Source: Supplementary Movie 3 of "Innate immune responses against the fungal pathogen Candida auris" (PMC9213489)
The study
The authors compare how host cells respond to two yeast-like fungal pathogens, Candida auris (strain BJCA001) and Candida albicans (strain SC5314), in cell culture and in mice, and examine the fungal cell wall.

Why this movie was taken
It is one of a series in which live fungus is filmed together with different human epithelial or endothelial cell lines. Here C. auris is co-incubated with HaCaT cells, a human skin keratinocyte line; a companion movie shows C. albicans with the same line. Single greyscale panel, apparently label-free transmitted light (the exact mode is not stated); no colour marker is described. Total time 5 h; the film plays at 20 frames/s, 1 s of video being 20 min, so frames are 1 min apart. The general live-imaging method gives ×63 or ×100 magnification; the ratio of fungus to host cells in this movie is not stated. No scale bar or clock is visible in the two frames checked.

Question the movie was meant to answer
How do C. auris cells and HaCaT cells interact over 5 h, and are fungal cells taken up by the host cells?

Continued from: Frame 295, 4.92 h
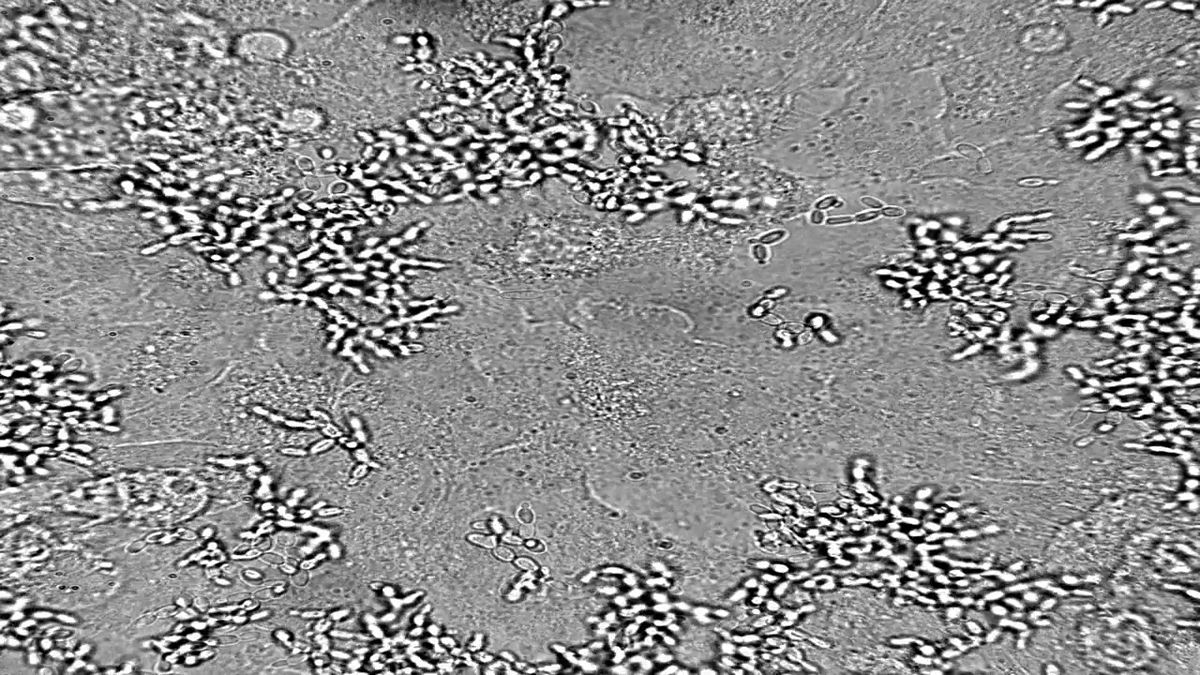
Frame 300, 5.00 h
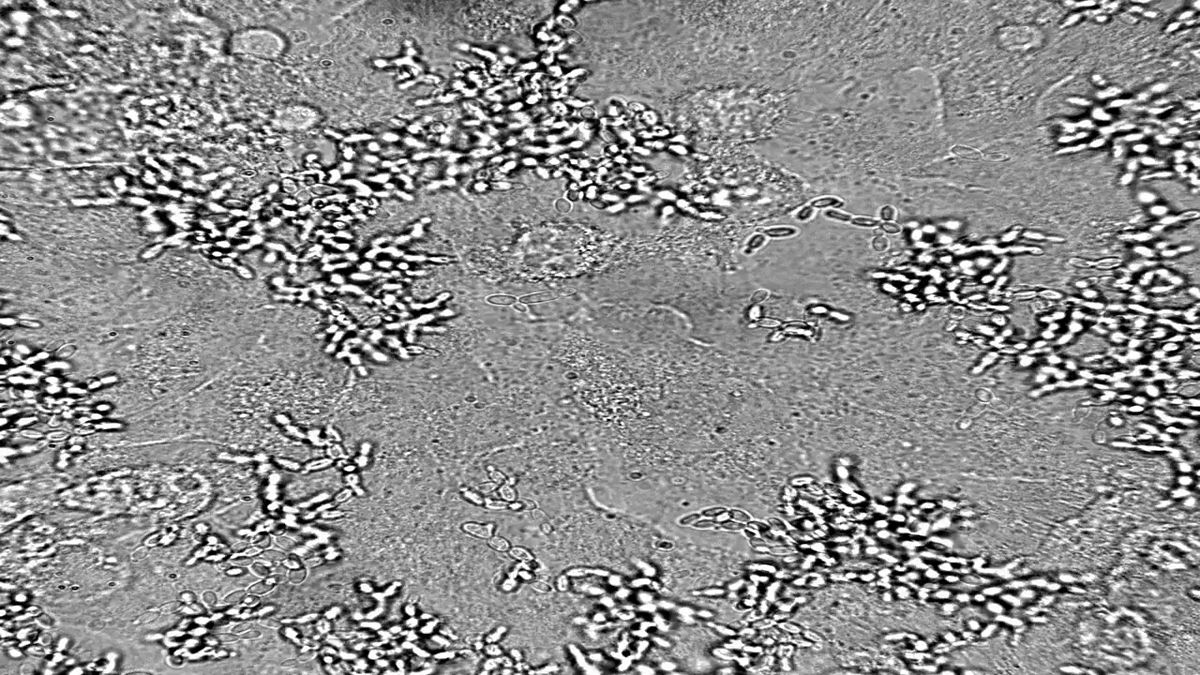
*C. auris* ends the film still swapping weak contacts: the branched group below the star swings against the right-edge aggregate from 4.93 h and is broadly joined to it by about 4.98 h, too fast for budding. The chain beside the star touches it again, and a thin-walled chain spreads from the lower-right clump by 4.95 h, while the bottom-centre array loosens into two parts.

Below the joined group, a faint branched yeast group appears at 4.93 h, turns into a V, then tips one cell nearly end-on. It lies where the uptake candidate flickered a few minutes earlier and is probably the same group; such free turning argues against tight engulfment.

The granular keratinocyte beneath the central aggregate shows its organelle-rich centre more sharply, through slight contraction or focus, and stays whole. The coarsely granular upper-left area still carries its two smooth rounded bodies, so local host-cell injury remains possible there. Over 5 h, then, the fungus built branched yeast-form aggregates, probably by budding with incomplete separation plus capture, on a keratinocyte layer that stayed largely intact and in which one cell divided. Hyphae never became evident, and uptake was not demonstrated.

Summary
*Candida auris* multiplies as a budding yeast on HaCaT keratinocytes and builds branched aggregates from daughters that probably stay attached. At 0.00 h the yeasts are mostly single cells, mother–bud pairs and small clusters, drifting over spread host cells. By 0.94 h groups are meeting and lodging together, while one nearly stationary group has grown from a mother–bud pair (0.30 h) to at least four joined cells. By 1.57–2.21 h constricted chains and dense piles dominate, with gradual gains in small groups supporting growth and sudden gains supporting capture. From 3.58 h chains bridge the piles into a network whose links open and re-form within minutes. Branches often travel intact (3.88–3.96 h), so bonds within chains seem stronger than contacts between groups. By 5.00 h far more yeast is in view, without evident hyphae, although growth and arrival cannot be fully separated.

The keratinocytes keep remodelling edges and ridges, also away from yeast. One rounds up, divides and respreads (about 3.9–4.9 h). Another contracts, and an upper-left area turns coarsely granular from about 1.4 h and later bears two smooth, probably bleb-like bodies. Most of the layer stays spread, with no widespread lysis.

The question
The movie answers partly. It clearly shows extensive, reversible association: yeasts drift, lodge near ridges and cell tips, turn and leave, while aggregates spread over largely intact keratinocytes (0.00, 2.21, 3.96 and 5.00 h). Some retention is lasting, as with the bent chain, but true adhesion cannot be told from trapping.

Uptake was not demonstrated. The best candidate, a pair apparently looped by a border at 4.62–4.77 h, lost that loop by 4.82 h; yeasts at the same place then came in and out of focus and turned freely by 4.93–5.00 h. Most yeasts visibly remain in mobile groups, but transmitted light cannot separate above from inside, and piles hide cells, so occasional uptake is not excluded.

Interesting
Chains hold while groups part (3.04–3.96 h). In other work *C. auris* aggregates in two ways, by failed cell separation or by an adhesin that holds separated cells together [PMC10957086]; both could act here, perhaps making units too large to engulf. Yet this strain, BJCA001, is described elsewhere as a single-celled yeast form whose evolved mutants aggregate [PMC10944540], so the chains may reflect culture conditions or merely slow separation during fast growth. I am fairly confident of the pattern, less of the cause. Calcofluor white staining, chitinase or protease treatment, and separation or adhesin mutants under gentle flow would test it.

The rounded left keratinocyte held a plate-like bar from about 4.26 to 4.60 h, showed two separating bars at 4.65–4.67 h, furrowed at 4.70 h and became two daughters by about 4.75 h. Confidence in a completed division beside dense fungus is high, although one cell says nothing about rate. H2B-GFP imaging with and without yeast would show whether the cell cycle is slowed.

The upper-left granular area with its rounded bodies could be local injury, retraction or thickening; confidence in any cause is low, and no uninfected control is shown. A membrane-impermeant dye and annexin V would tell.

A granular keratinocyte at lower left contains a round, ring-like body at 3.96 and 4.48 h, less distinct by 5.00 h. It could be a vacuole, a nucleus or, less likely, a yeast-containing compartment; confidence in any identity is low. LAMP1 labelling, a nuclear dye and inside/outside staining of fluorescent yeast would distinguish these.

